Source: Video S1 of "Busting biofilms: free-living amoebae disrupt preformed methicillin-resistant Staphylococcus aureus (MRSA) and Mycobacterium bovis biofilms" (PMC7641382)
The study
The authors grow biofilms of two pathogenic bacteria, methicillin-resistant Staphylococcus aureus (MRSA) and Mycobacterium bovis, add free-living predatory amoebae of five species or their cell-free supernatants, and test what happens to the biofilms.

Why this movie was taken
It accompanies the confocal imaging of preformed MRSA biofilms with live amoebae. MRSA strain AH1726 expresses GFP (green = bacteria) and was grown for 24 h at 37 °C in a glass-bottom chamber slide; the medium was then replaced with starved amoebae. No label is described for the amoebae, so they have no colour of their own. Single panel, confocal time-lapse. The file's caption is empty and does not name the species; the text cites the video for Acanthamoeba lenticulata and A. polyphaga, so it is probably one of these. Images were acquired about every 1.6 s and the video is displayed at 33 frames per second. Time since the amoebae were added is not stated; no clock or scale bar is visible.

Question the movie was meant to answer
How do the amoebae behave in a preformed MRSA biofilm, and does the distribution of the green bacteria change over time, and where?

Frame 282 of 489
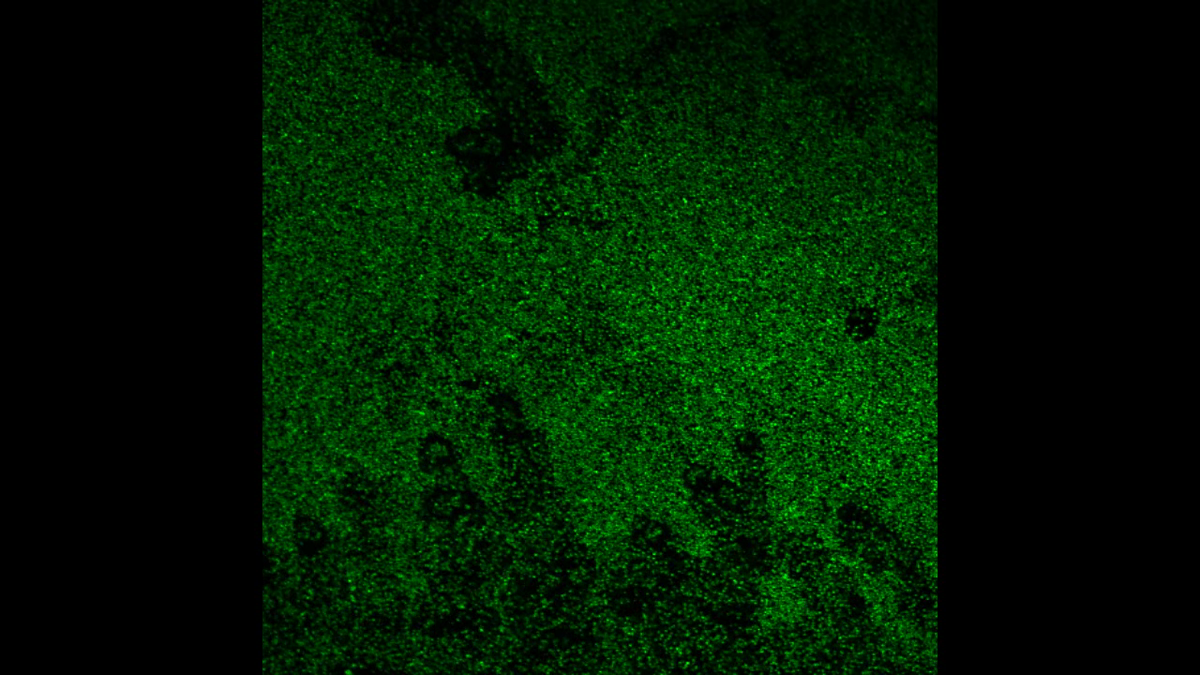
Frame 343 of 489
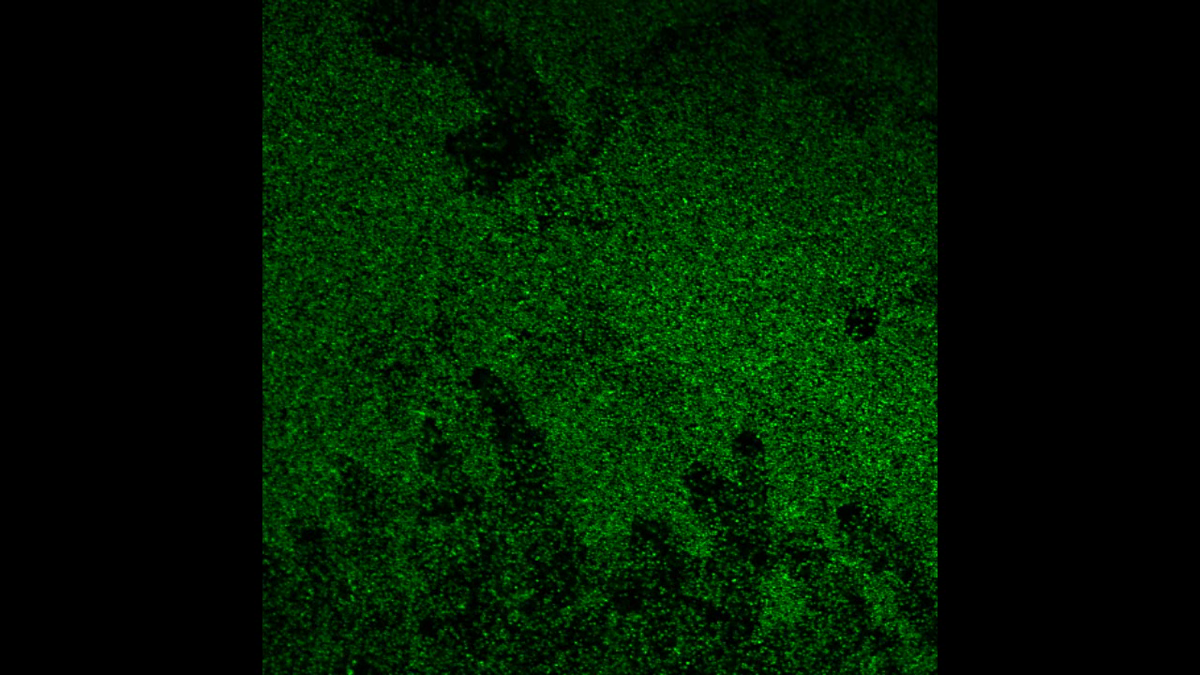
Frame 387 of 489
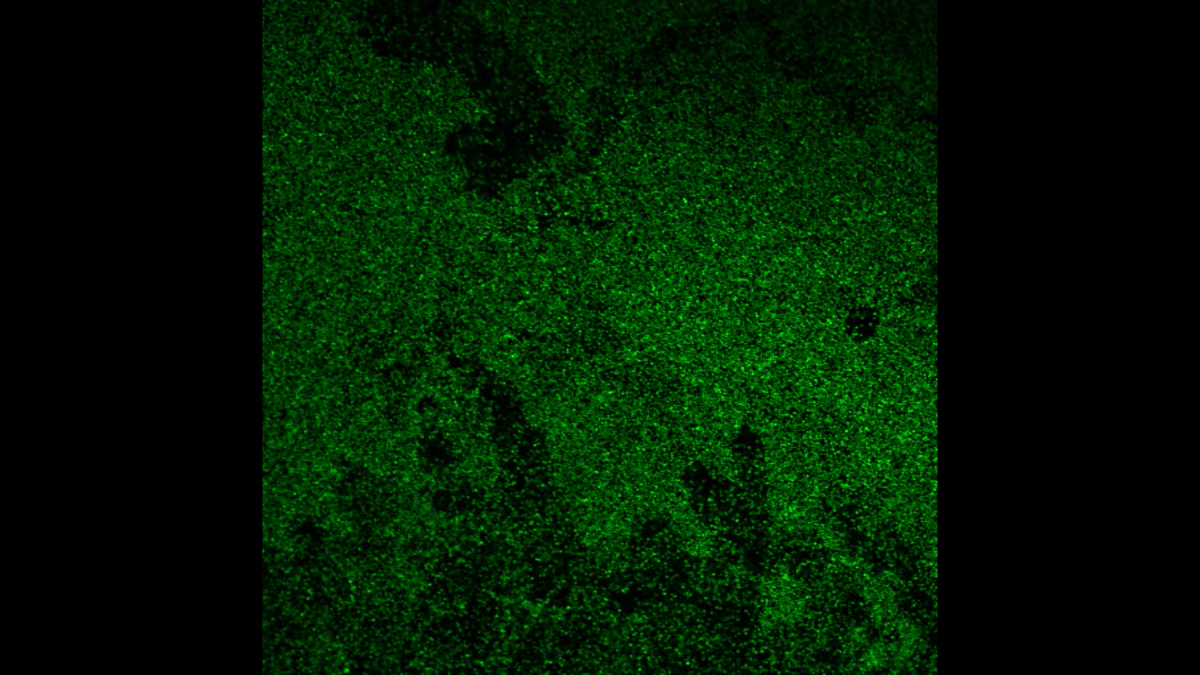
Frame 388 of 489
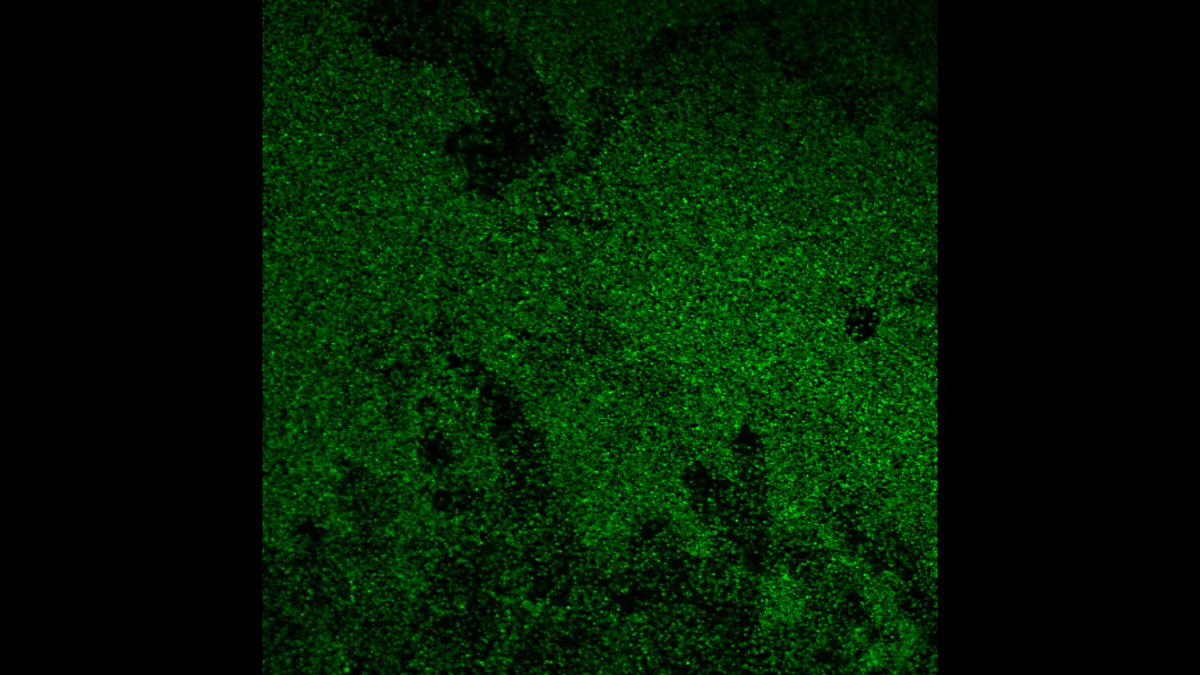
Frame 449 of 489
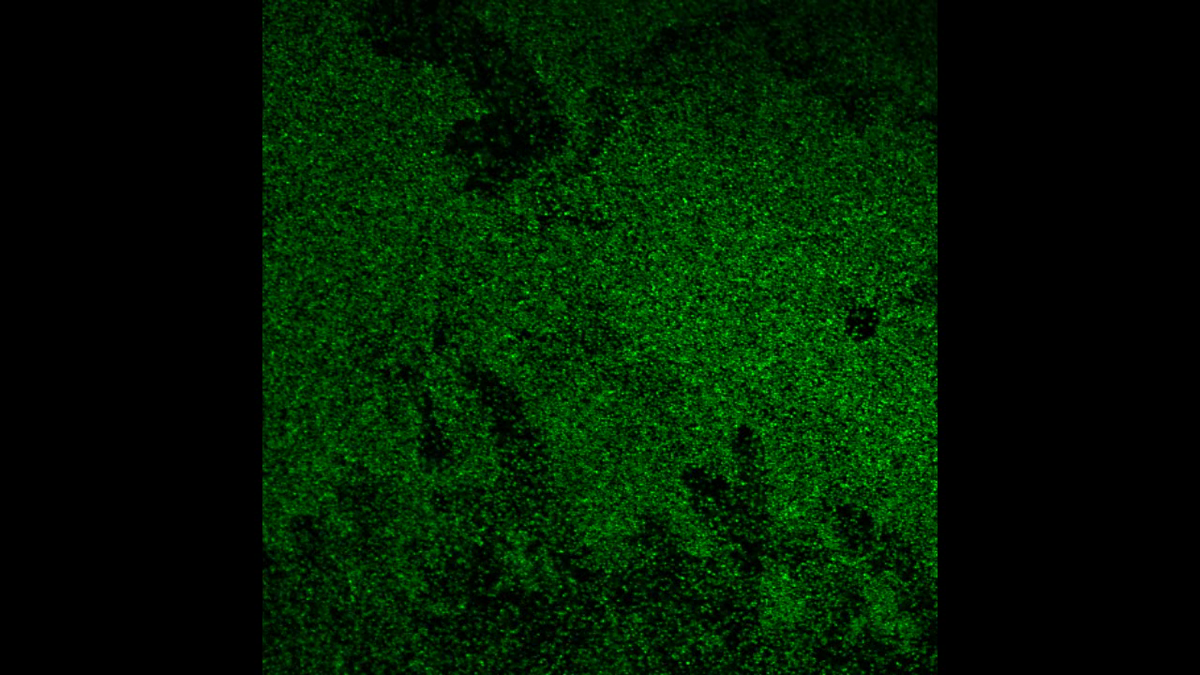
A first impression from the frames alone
Two neighbouring amoebae change from rounded bodies to long processes led by an apparently separate GFP-poor spot. Seen in frames: both cells begin as rounded silhouettes with internal GFP. They later narrow, and each is led by a small compact GFP-poor spot that moves along a continuous curved path. GFP lies between spot and body, although a thin, broken dark link is visible late (475 to 489). Inference: the spot may be the in-focus tip of a pseudopod that tunnels above or below the section, which would be a way of entering a stiff biofilm without clearing a body-wide path. A whole cell passing obliquely through the section could look similar.

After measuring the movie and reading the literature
Two amoebae narrow into dark-tipped fingers in biofilm
In one movie, two amoebae in a staphylococcal biofilm change from round outlines to narrower ones led by a small dark tip, and the green patch behind each tip is rearranged rather than undisturbed biofilm, so the tip is best read as the front edge of the advancing cell.

What cannot be tested comes first: the movie is a single optical section with no amoeba label, so whether the leading spot is a pseudopod, and at what depth it runs, stays open.

The description itself holds in 2 of 2 named cells. Both begin as dark rings with green centres and end longer and narrower, each preceded by a small dark spot. There is no drift or splice, fixed structure stays in focus, and dividing out early frames leaves both moving spots. They advance at 0.44 and 0.49 px per frame. It is not general: about five other followable cells in the field show no separate spot (by eye).

The green speckle serves as a fingerprint of the biofilm. If the cell tunnelled above or below an untouched section, the lawn between spot and body should keep its speckle. In 2 of 2 gaps it does not: correlation with the earlier pattern falls from above 0.95 to near zero, while lawn beside the path stays at 0.98 or more. Kymographs trace each spot back to the front rim of its ring. Dark sides join spot and body beyond all 60 lawn controls in 7 of 8 windows, enclosing a brighter middle in 7 of 8. So the spot looks like the front cap of a narrow, dark-edged outline.

Several results are weaker or go against this. The gap material moves clearly forward in only 4 of 8 windows, patch matching gave scattered shifts, and the late sides are shallow. The changing texture of the dark bodies does not prove that they are cell rather than vacated track, because an old trail changes equally. A cell leaving the section obliquely would also shrink in outline; a ring count meant to test this was inconclusive. Bacteria closing behind the tip remain possible.

I commit, at about 60%, to the spot being the GFP-free leading edge of the advancing cell. The reader's interpretation is partly right: a tip, yes; tunnelling without disturbing the section, not supported.

The paper reports channels bored by migrating A. lenticulata and A. polyphaga and cites this video; Fig. 2 shows the endpoint, and Figs 1 and 3 are bulk assays. Elongation with clear projections is ordinary for Acanthamoeba, and Entamoeba is known to enter biofilm. What remains new is a modest detail in two cells. A membrane label with fast z-stacks would settle it.

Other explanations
1. Oblique exit: the whole cell climbs or sinks and the section cuts less of it (about 22% as the main cause; may combine with the best explanation). For: several lower outlines look fuzzier late while fixed structure stays in focus. Against: ring count shows no clear loss (13, 22, 17 at frames 6, 206, 486), but that count is noisy. Not excluded.
2. Lawn loosened by the tip closing behind it, outside the cell (about 10%). For: local gap brightness returns to 0.7-0.9 in places; half of the gap windows are nearly still. Against: forward motion in the other half; dark sides persist.
3. Out-of-plane pseudopod with the in-section lawn left undisturbed (about 5%). Against: speckle lost in 2 of 2 gaps. Caveat: a cell above or below could distort the image of intact lawn by refraction; the persistent loss after the tip has passed, and forward motion in 4 of 8 windows, make this less likely but do not exclude it.
4. Separate small cell or pre-existing hole (about 2%). Against: continuous kymographs from the rim, 2 of 2; old marks divided out.
5. Drift, refocus or splice (about 1%): checks show none.

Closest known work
Nearest: PMC7641382 (opened), the source: Acanthamoeba bore channels in MRSA biofilm while migrating. Left as new: the outline narrows, a GFP-free tip leads, and the lawn behind the tip is rearranged before the wide channel appears, in 2 cells.
PMC4173000 (opened): Acanthamoeba griffini change from ovoid to elongated and extend hyaline projections; same shape change, no biofilm.
PMC10562373 (opened): Entamoeba histolytica penetrates and clears B. subtilis biofilm and contains bacteria; other species, no tip dynamics in the passages read.
PMC10547685 (opened): Acanthamoeba on preformed Burkholderia biofilm, biomass endpoints in the passages read.
PMC7007555 (opened): Dictyostelium under load switches from pseudopods to blebs; not biofilm.
PMC5614560 (opened): pseudopods of neutrophil-like cells in 3D; not biofilm.
PMC5715939 (opened): macrophages slowed in Candida biofilm; no tip in the passage returned.

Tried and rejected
Automatic ring count as a test of cells leaving the section: noisy, no trend. First front tracker lost path 1; the threshold front replaced it, but on path 1 it drops to the body after about frame 420, so fits stop at 430. Patch matching over 12 frames followed three of four spot cases but gave scattered shifts for gaps and bodies. First wall test had too few controls, some on the neighbouring track, and failed for amoeba 2; repeated with 60 undisturbed-lawn placements per window. My earlier use of changing body texture as proof of a living body is withdrawn, because the old trail changes equally.

